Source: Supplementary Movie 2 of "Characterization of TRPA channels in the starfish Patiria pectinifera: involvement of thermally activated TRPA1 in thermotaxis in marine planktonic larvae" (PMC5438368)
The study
The authors place swimming larvae of the starfish Patiria pectinifera in a long narrow chamber whose ends can be heated or cooled, film where the larvae go, and study two TRPA ion channel genes, from a family that includes temperature sensors in other animals.

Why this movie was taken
It is the no-gradient condition of the chamber assay, for comparison with assays in which one end is warmer. The larvae are normal, untreated 4-day-old bipinnaria larvae; about 50 are spread evenly in seawater, and the whole chamber is held at 20 °C. There is one panel: the entire chamber, with larvae appearing as small pale specks on a dark background. No fluorescent marker is described. In the assay, images were taken every 20 s and larvae were counted in four equal areas along the chamber at 0, 30 and 60 min; the file has 180 frames, with no printed clock or scale bar.

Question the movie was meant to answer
How do larvae move and distribute along the chamber over time when the temperature is the same everywhere?

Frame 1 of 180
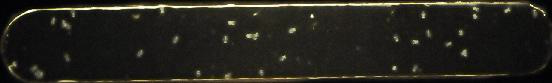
Most of the pale specks are four-day-old bipinnariae, transparent, unstained larvae seen by the light their tissue scatters; a few smaller or fainter specks need not be larvae. In bipinnariae generally, bands of ciliated cells loop around the body, and their beating both propels the larva and draws food particles toward the mouth. Larval neurons along these bands can probably alter the beat, so a sensory input could change speed or heading. TRPA channels are candidates for the temperature input, since relatives in other animals open in response to heat, cold or irritants. With the whole chamber at 20 °C, larvae have no thermal direction to follow, so this run shows what swimming, gravity, walls and encounters between larvae do by themselves.

At the start, the population occupies nearly the full length of the chamber, both in open water and beside the walls, with no single end holding most of it. The spread is patchy, with a sparse stretch right of the middle, as chance placement of so few animals could produce. Elongated bodies lie along different axes in the close-up, so they share no obvious alignment; two seem to touch or overlap. Fewer than 50 are distinct, about 35, probably because some are faint, overlapping or hidden at the edges. One still cannot show who is swimming; at 20 s per image, 180 frames would cover about an hour.

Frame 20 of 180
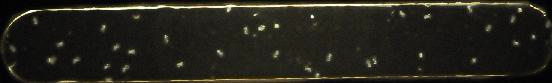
The larvae are swimming actively, and most are changing places along the chamber. Over these 19 images, about six minutes if they are 20 s apart, most larvae have left their starting places. A few spots stay occupied: a larva holds near the lower wall where the third and right quarters meet through frame 18 and probably beyond, and one keeps near the right upper wall. The two bodies that seemed joined near the upper wall are no longer together within three images, so they were probably passing neighbours, and other larvae come and go there at varied angles. Neighbouring larvae do not shift together, which favours individual ciliary propulsion over one shared current, although images this far apart cannot give each path or exclude local flow.

This mixing has brought several larvae into the sparse stretch right of the middle, while both ends remain occupied. Local groups form and dissolve, as expected if headings are reset by turns, walls and encounters without a thermal bias. A few specks near the upper wall never move and are probably debris or chamber marks.

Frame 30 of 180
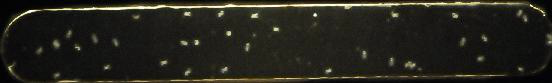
The larvae keep redistributing by individual swimming, with no steady drift toward either end. Over about three minutes, if images are 20 s apart, the leftmost quarter thins slightly while the quarter beside it gains a few larvae; changes this small are expected when independent swimmers cross arbitrary boundaries. The stretch right of the middle stays thinly occupied.

Not every larva travels all the time. A body against the lower wall holds its place through most of the interval, then is gone by frame 28, with a larva appearing just beside that spot, probably the same one. Walls may trap larvae temporarily; alternatively, their cilia may change mode, since in the related *Patiria miniata* cilia change stroke direction between swimming and feeding [PMC7017327].

Larvae pass the slender fixed speck near the upper wall, but from frame 28 one stops over it and keeps almost the same pose through 30. It has probably stuck there, on debris or a chamber mark. A compact speck farther right shifts slightly at frame 27, just after a larva overlaps it, so it is probably loose debris rather than a chamber mark.

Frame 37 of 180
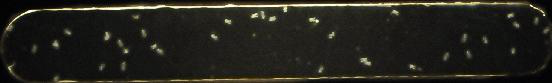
The population stays spread along the whole chamber while its members divide into travellers and larvae that hold station. By frame 37 the four quarters each contain roughly seven to eleven visible larvae, with the second quarter having lost a few, so exchange has continued without a drift toward either end.

Several larvae barely travel for the whole interval, including one in the left quarter away from the side walls and others near the lower wall. Holding station is therefore not only a side-wall effect; contact with the floor or a change in ciliary beating could explain it, but the beat is not resolved. The larva over the slender mark, a bright, notched body, keeps both position and orientation as swimmers gather beside it. A second one in the left quarter lies over another faint fixed mark and takes a single pose from frame 35. Both are probably stuck to something on the chamber surface.

Farther right, a larva reaches the compact speck, which then shifts away from the wall. Contact or cilia-driven flow probably moved it, strengthening the case for loose debris.

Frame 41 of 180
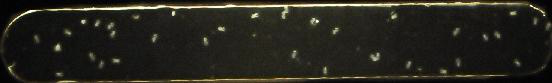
The larvae go on mixing through brief meetings, with no sign that contact holds most of them together. In the left quarter, two or three bodies overlap at frame 39 and are separate an image later. The swimmers gathered beside the notched body have mostly left by frame 38, and later visitors also move on. The second quarter falls to about five larvae while both neighbouring quarters gain one or two and the rightmost stays near nine, which suggests local exchange rather than a drift toward one end.

Larvae that hold station are not necessarily inactive. One stays beside the compact speck but changes outline repeatedly, and others near both walls pivot or shift slightly; their cilia are probably still beating while the surface, debris or altered beat limits travel. By contrast, the notched body and one larva-sized body in the left quarter keep a fixed pose, as expected if they are stuck, though quiet resting remains possible.

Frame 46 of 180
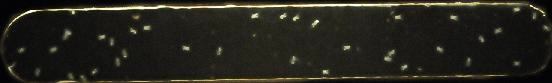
The population splits more clearly into swimmers and residents, so steady counts in one quarter need not mean steady exchange. In the quarter just right of the middle, about seven of ten larvae stay near the same spots through all six images, roughly 100 s if the interval is 20 s. Most pivot or change outline while staying there, so their cilia are probably still beating, with travel limited by floor or wall contact, mucus or a hovering, feeding-like beat. The notched body keeps its pose throughout, and the fixed left-quarter larva does so through frame 45; at 46 a visitor overlaps it.

Other larvae keep relocating. A pair overlapping just right of the middle is apart one image later, and two bodies lie end to end at frame 43 but no longer at 44. A touching pair at frames 45 and 46 has shifted between images; it may be the same pair or a new encounter. The left quarter rises from about 11 to 13 or 14 while its neighbour stays sparse at four or five, too small and brief a change to suggest directed movement.

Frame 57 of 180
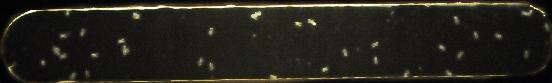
Station-holding now looks like a temporary state for some larvae: several residents just right of the middle resume travelling, while others stay. After frame 50, one leaves the upper-wall group, and one farther from that wall and another farther right along it also appear to go. That quarter falls from about ten larvae to seven, the sparse second quarter rises to about six, and the ends change little, so this is local exchange. With no thermal cue, release could come from a switch in ciliary beating or from slipping free of mucus or a surface.

The fixed left-quarter larva also loses its hold: after two more images overlapping its visitor, only one larva is left there at frame 49, and it turns from image to image while staying near the mark. The visitor may have jostled it loose, although which of the two remains is unknown.

At least four residents just right of the middle keep their places for about 220 s (at 20 s per image). One swings around the compact speck like a tethered larva with beating cilia. The larva leaving the upper-wall group probably reaches the notched body; the two remain joined from frame 53 to 57, so contact can outlast a passing meeting.

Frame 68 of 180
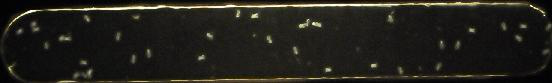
The larvae keep trading places while the population's distribution holds nearly steady: the quarters contain about 12, 6, 7 and 9 visible larvae at frame 57, and 12 or 13, 6, 8 and 9 at frame 68. Without a thermal cue, local exchange plus a resident fraction is enough to explain this.

Swimmers also become residents. By frame 59 a larva occupies a place near the upper wall in the left quarter, and through frame 68 one stays there while changing orientation, probably with cilia still beating. In the right quarter, another holds near that wall until frame 64 and is gone by 66. About five larvae just right of the middle remain throughout.

The notched body's companion separates by frame 63 and settles nearby, so any adhesion was reversible; the notched body does not move. Clusters at frame 64 (near the left upper wall) and 66 (right quarter) loosen within two images, favouring crossings, some perhaps at different depths. Near the left lower wall, by contrast, up to five larvae gather from about frame 65 and most are still close together at 68. They turn and shift rather than lock together, so slow residents sharing one place explain it at least as well as adhesion.

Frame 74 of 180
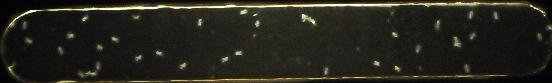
Release from an attachment site is now visible, even for an animal that had held one pose for many minutes. The notched body near the upper wall keeps its pose through frame 71 and is joined by a visitor at frame 72. By 74 two larvae lie clear of the spot and the slender mark it had covered is bare again, so it was a living larva held at that mark. The visitor may have jostled it free, or it may have slipped its tether or resumed forward beating. At the compact speck, the larva pivoting there and its neighbour nearby shift position repeatedly, but both are still close by at 74.

Others remain resident: one near the left upper wall and one away from the walls in the right quarter pivot in place, probably with cilia beating. The gathering near the left lower wall also persists, still with three or four larvae at 74, and a larva keeps turning beside the left-quarter mark where one had been fixed.

In the right quarter, larvae meet at frame 70, part by 71, and two or three overlap again later. Quarter counts shift by only one or two, still local exchange.

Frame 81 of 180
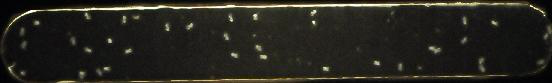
Residents and travellers are now sorting unevenly, so the quarter just right of the middle holds mostly residents. Three larvae near its lower wall keep their places throughout, about 140 s at 20 s per image, but turn from image to image, so their cilia are probably still beating. Few swimmers cross the open water between them and the middle, and the quarter ends with only four or so larvae, while the two quarters to its left gain one or two each.

Of the two larvae at the compact speck, one leaves by about frame 76. The other stays, changing pose from image to image and shifting to the wall side of the speck, which itself does not move. Mucus or local surface there may help hold it, though it is not rigidly fixed.

A trio near the left lower wall separates at frame 75, yet about three larvae remain there through 81. Larvae briefly lie over the slender mark at 75 and 81, but none settles there in the notched body's pose during this interval. Neither end accumulates larvae.

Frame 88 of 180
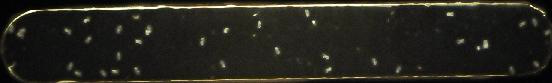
The larvae keep their even spread through a balance of staying and moving, and the stay sites persist while individuals turn over elsewhere. The three residents near the lower wall just right of the middle stay through frame 88 and still pivot, extending their stay to about 280 s (at 20 s per image). Two larvae near the left lower wall and one near the left upper wall also stay and change pose. Probably all still beat their cilia, against a surface or a tether. The larva beside the compact speck remains.

A different kind of stay begins near the right upper wall, where a larva stops at frame 84 and barely turns through 88, much as the notched body did. It lies about where another larva held until frame 64, so some spots on the chamber surface may be sticky; quiet resting is also possible.

Swimmers cross or pass the slender mark without settling, although it earlier held the notched body for about 15 min. Reaching such a spot is therefore not enough; capture may depend on how a larva meets it. A swimmer nears the leftmost lower-wall resident by 88. Quarters go from roughly 13, 8, 5 and 9 to 13, 6, 6 and 9, still without drift.

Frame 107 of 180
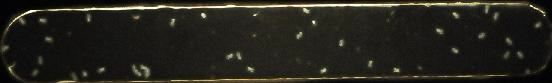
The larvae keep a near-even distribution, but the swimmers are not freely mixing along the whole chamber. The open water between the residents right of the middle and the right-hand group stays almost unvisited: most images show no larva away from the lower wall there, and the few visits come from the left, at frames 97 and 98 and again at 106 and 107. The right quarter's steady count, now about 11, therefore probably owes much to larvae recirculating near that end. Local flow or looping paths could do this at uniform temperature.

The three lower-wall residents right of the middle are still there and pivoting, about 11 minutes after frame 74. A larva also stays beside the compact speck. The still larva near the right upper wall keeps one pose through frame 104, about 7 min at 20 s per image, and its spot is bare at 105. By contrast, a larva left of the middle, away from the walls, now holds one place from frame 94.

Several larvae spaced along the left lower wall at frame 104 form a touching cluster by 107; whether they adhere or are merely meeting is unclear.

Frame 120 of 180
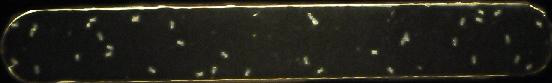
Crossings and encounters continue without a thermal cue, and the population still does not build up at either end. The quiet open water right of the middle is now being used. A swimmer appears near the upper wall there by frame 109 and farther right by 111. From 113, a larva enters that stretch from around the right-hand group's edge, and an overlapping pair occupies its right side at 118 and 120. Occasional passage therefore links the groups, although individual routes are uncertain.

The left lower-wall cluster has broken up by 109, which fits a meeting rather than firm adhesion. The three lower-wall residents persist and pivot, but after 111 the middle one creeps more than a body length away from the wall. That suggests weak propulsion or slow local flow more than a fixed tether.

At frame 114 a second larva settles over the compact speck itself and barely moves through 120, while the older resident beside it goes on changing pose: one site thus has a nearly fixed larva next to a moving one. The larva that had held one place left of the middle leaves after 114. Quarters hold roughly 11, 7, 8 and 10 larvae.

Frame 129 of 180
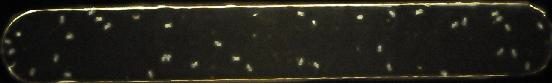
The larvae now swim repeatedly through the stretch right of the middle, so the right-hand group is not cut off. One or more travelling larvae occupy that water in most images, and the quarters hold roughly 12, 8, 7 and 11, still with no drift toward an end. Two larvae at the right end keep their places for the full interval (about 180 s at 20 s per image), so residents as well as recirculating swimmers sustain its count.

The larva lying over the compact speck is probably released: by frame 125 the speck stands exposed, and a larva lies just right of it, then progressively farther right until 128. The other stays near the wall, slightly away from the speck, so the speck is not a firm tether. Conversely, two larvae become fixed. One near the right upper wall holds nearly one pose from frame 125 even as another comes close. A second, near the upper wall at the right of the third quarter, stops over a faint mark at 128 and has the same pose at 129, which suggests sticking.

The three lower-wall residents persist; the middle one's outward creep has almost stopped, though it still pivots. A visitor overlaps the leftmost at 127 and is apart by 129 without dislodging it.

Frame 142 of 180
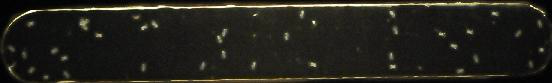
The larvae keep mixing locally, again without a net shift: the quarters hold roughly 12, 8, 7 and 10. A swimmer in the open stretch right of the middle, probably the larva that had left the compact speck, turns back leftward and reaches it again at frame 133. It is clear by 135, while the resident there stays. Such an out-and-back path takes a swimmer nowhere overall. That stretch then looks largely empty through 142, so its traffic is intermittent.

The middle lower-wall resident now creeps back toward the wall and its right-hand neighbour, lying beside it at 138 to 142 while pivoting. This reversal counts against a steady outward flow; weak swimming or changing local flow fits better.

Left of the middle, a larva that held station near the upper wall through 138 is gone by 140. It is probably one of a touching pair just left of that spot, which separates by 142. Near the left upper wall, about three larvae cluster at 142, too recently to distinguish meeting from adhesion. The larva near the right upper wall and the one at the right of the third quarter keep their fixed poses, and two at the right end remain.

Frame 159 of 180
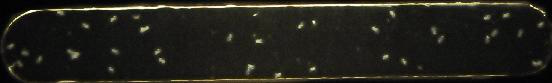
The larvae's resident fraction turns over while the even spread holds: quarters hold roughly 12, 7, 7 and 10 at frame 159. The larva held near the right upper wall keeps its place through frame 151, is overlapped by a visitor at 153, and its spot is empty by 156, with a touching pair just to the right. This resembles the notched body's release, so encounters may help free held larvae. Yet the larva fixed near the upper wall at the right of the third quarter is touched by visitors at 145 and 151 and does not change pose, so contact alone is not enough.

Near the lower wall, toward the right of the third quarter, two close residents overlap at 145; by 148 one remains and another larva lies farther out, probably its released neighbour. The compact speck's companion creeps about a body length or more from the wall, suggesting weak swimming rather than a fixed tether.

The left upper cluster loosens by 145, so it was a meeting. Larvae reoccupy the open stretch from 148, probably including one lingering there rather than crossing, so stalling can also occur away from the side walls.

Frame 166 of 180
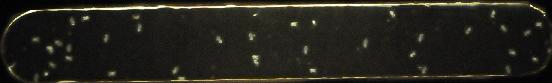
Some larvae now appear to do something between holding station and travelling: they swim short, reversing paths within a small area. Probably the same larva moves left in the open stretch until frame 161, right toward the upper-wall resident by 164, then left again. Just left of the middle, four or so larvae shift and turn every image yet hardly leave, and two near the lower wall repeatedly overlap and part. Asymmetric ciliary beating, a feeding-like hover or local eddies could produce such looping. It would limit spread even while larvae swim, adding to residency as a reason for the steady distribution.

Encounters do not reliably free held larvae: the upper-wall resident keeps its place despite the close approach. Near the lower wall, two residents at the right of the third quarter probably overlap at 161, and both earlier places are vacated by 163.

The left-quarter swimmers keep rearranging, and quarters hold roughly 12, 7, 6 and 11, still without thermal-like drift.

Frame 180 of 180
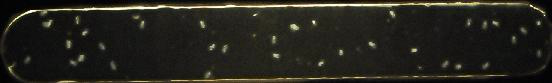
The larvae end the run still mixing locally, with quarters holding roughly 12, 6, 7 and 10, much like the counts at frame 57. Without a thermal cue, turnover among swimmers, loopers and residents has produced no build-up, although the left quarter stays somewhat fuller. This is the baseline for a heated end; it does not test TRPA function.

Some long stays end and others do not. Two or three larvae near the lower wall right of the middle keep close places through frame 175, but only one remains by 178; another, in the open stretch, is probably a released neighbour. The remaining larva has crept slightly rightward, again suggesting weak propulsion rather than a tether. By contrast, the larva over the faint mark near the upper wall at the right of the third quarter has held one pose since frame 128, about 17 min at 20 s per image, as expected if it is stuck.

Away from the walls, a larva at the right of the third quarter pivots nearly in place from 168 to 180. One in the open stretch, probably the same animal, shifts right, left and right again, supporting reversing paths. The left-end group scatters and re-forms repeatedly, so its gatherings are transient.

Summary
Four-day bipinnariae move themselves with ciliary bands, and in the related *Patiria miniata* the cilia change stroke direction between swimming and feeding [PMC7017327]. At a uniform 20 °C they have no thermal heading, so turns, walls and encounters shape their routes. Most larvae had left their starting places by frame 20 (about 6 min, assuming 20 s per image), and neighbours moved independently, as expected of individual swimmers.

From frames 30 to 46 (10–15 min) the population split into travellers and larvae that held station, roughly a quarter of those visible. Stays came in two kinds. Some larvae locked into one pose, several of them over a fixed mark: one from frame 28 until about 73 (15 min), one in the left quarter for about 3 min, and one from frame 128 to the end (17 min). Others pivoted and crept slowly, probably with cilia beating; several near the lower wall did so for half an hour or more. Some larvae swam short reversing paths, as around frames 125–133 and 157–180. The open stretch right of the middle was rarely visited from about frame 70 to 105 but was used before and after. Clusters formed and dissolved, without build-up at either end.

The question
The larvae swim individually and stay spread along the chamber, with local exchange but no sustained drift toward either end. Approximate counts from left to right were 12, 6, 7 and 9 at frame 57, and 12, 6, 7 and 10 at frame 180; averages over the first and last 20 images also differ by only about one larva per quarter. The spread is not perfectly even, since the left quarter is usually fullest. The contrast is clear in the companion run with a warmer left end, where the left quarter rises from about 10 to 26 visible larvae while the cooler right quarter nearly empties.

The movie answers the distribution question clearly for this chamber, but the movement question only partly. Images far apart do not give continuous paths or speeds, only about 35 of the 50 larvae are distinct, and steady counts partly reflect residents and looping swimmers. One run cannot give variability between trials or test TRPA.

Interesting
First, fixed-pose larvae lie at particular spots, some with a visible mark that was there before the larva and, where it left, remained. This suggests sticky debris or surface flaws, while the pivoting, creeping residents suggest a feeding-like beat, surface contact or a mucus tether. I am confident of the two patterns, but not of their causes. High-magnification imaging of cilia with tracer beads, in a cleaned chamber and with and without food, could separate these.

Second, held larvae sometimes leave after a visitor arrives (frames 46–49, 72–74 and 153–156), so contact may dislodge them or trigger a change in beating. Confidence is low, because another fixed larva was touched at least twice without leaving. Release rates with and without contact could be compared at video rate, and held larvae touched gently with a probe.

Third, some larvae loop locally and the left quarter stays somewhat fuller, so spread may be limited even without a cue. Looping is moderately certain, although identities are inferred; a real left bias is doubtful. Continuous tracking, tracer beads for flow, and repeats with the chamber reversed or the lighting changed could distinguish asymmetric swimming, eddies and chamber bias.

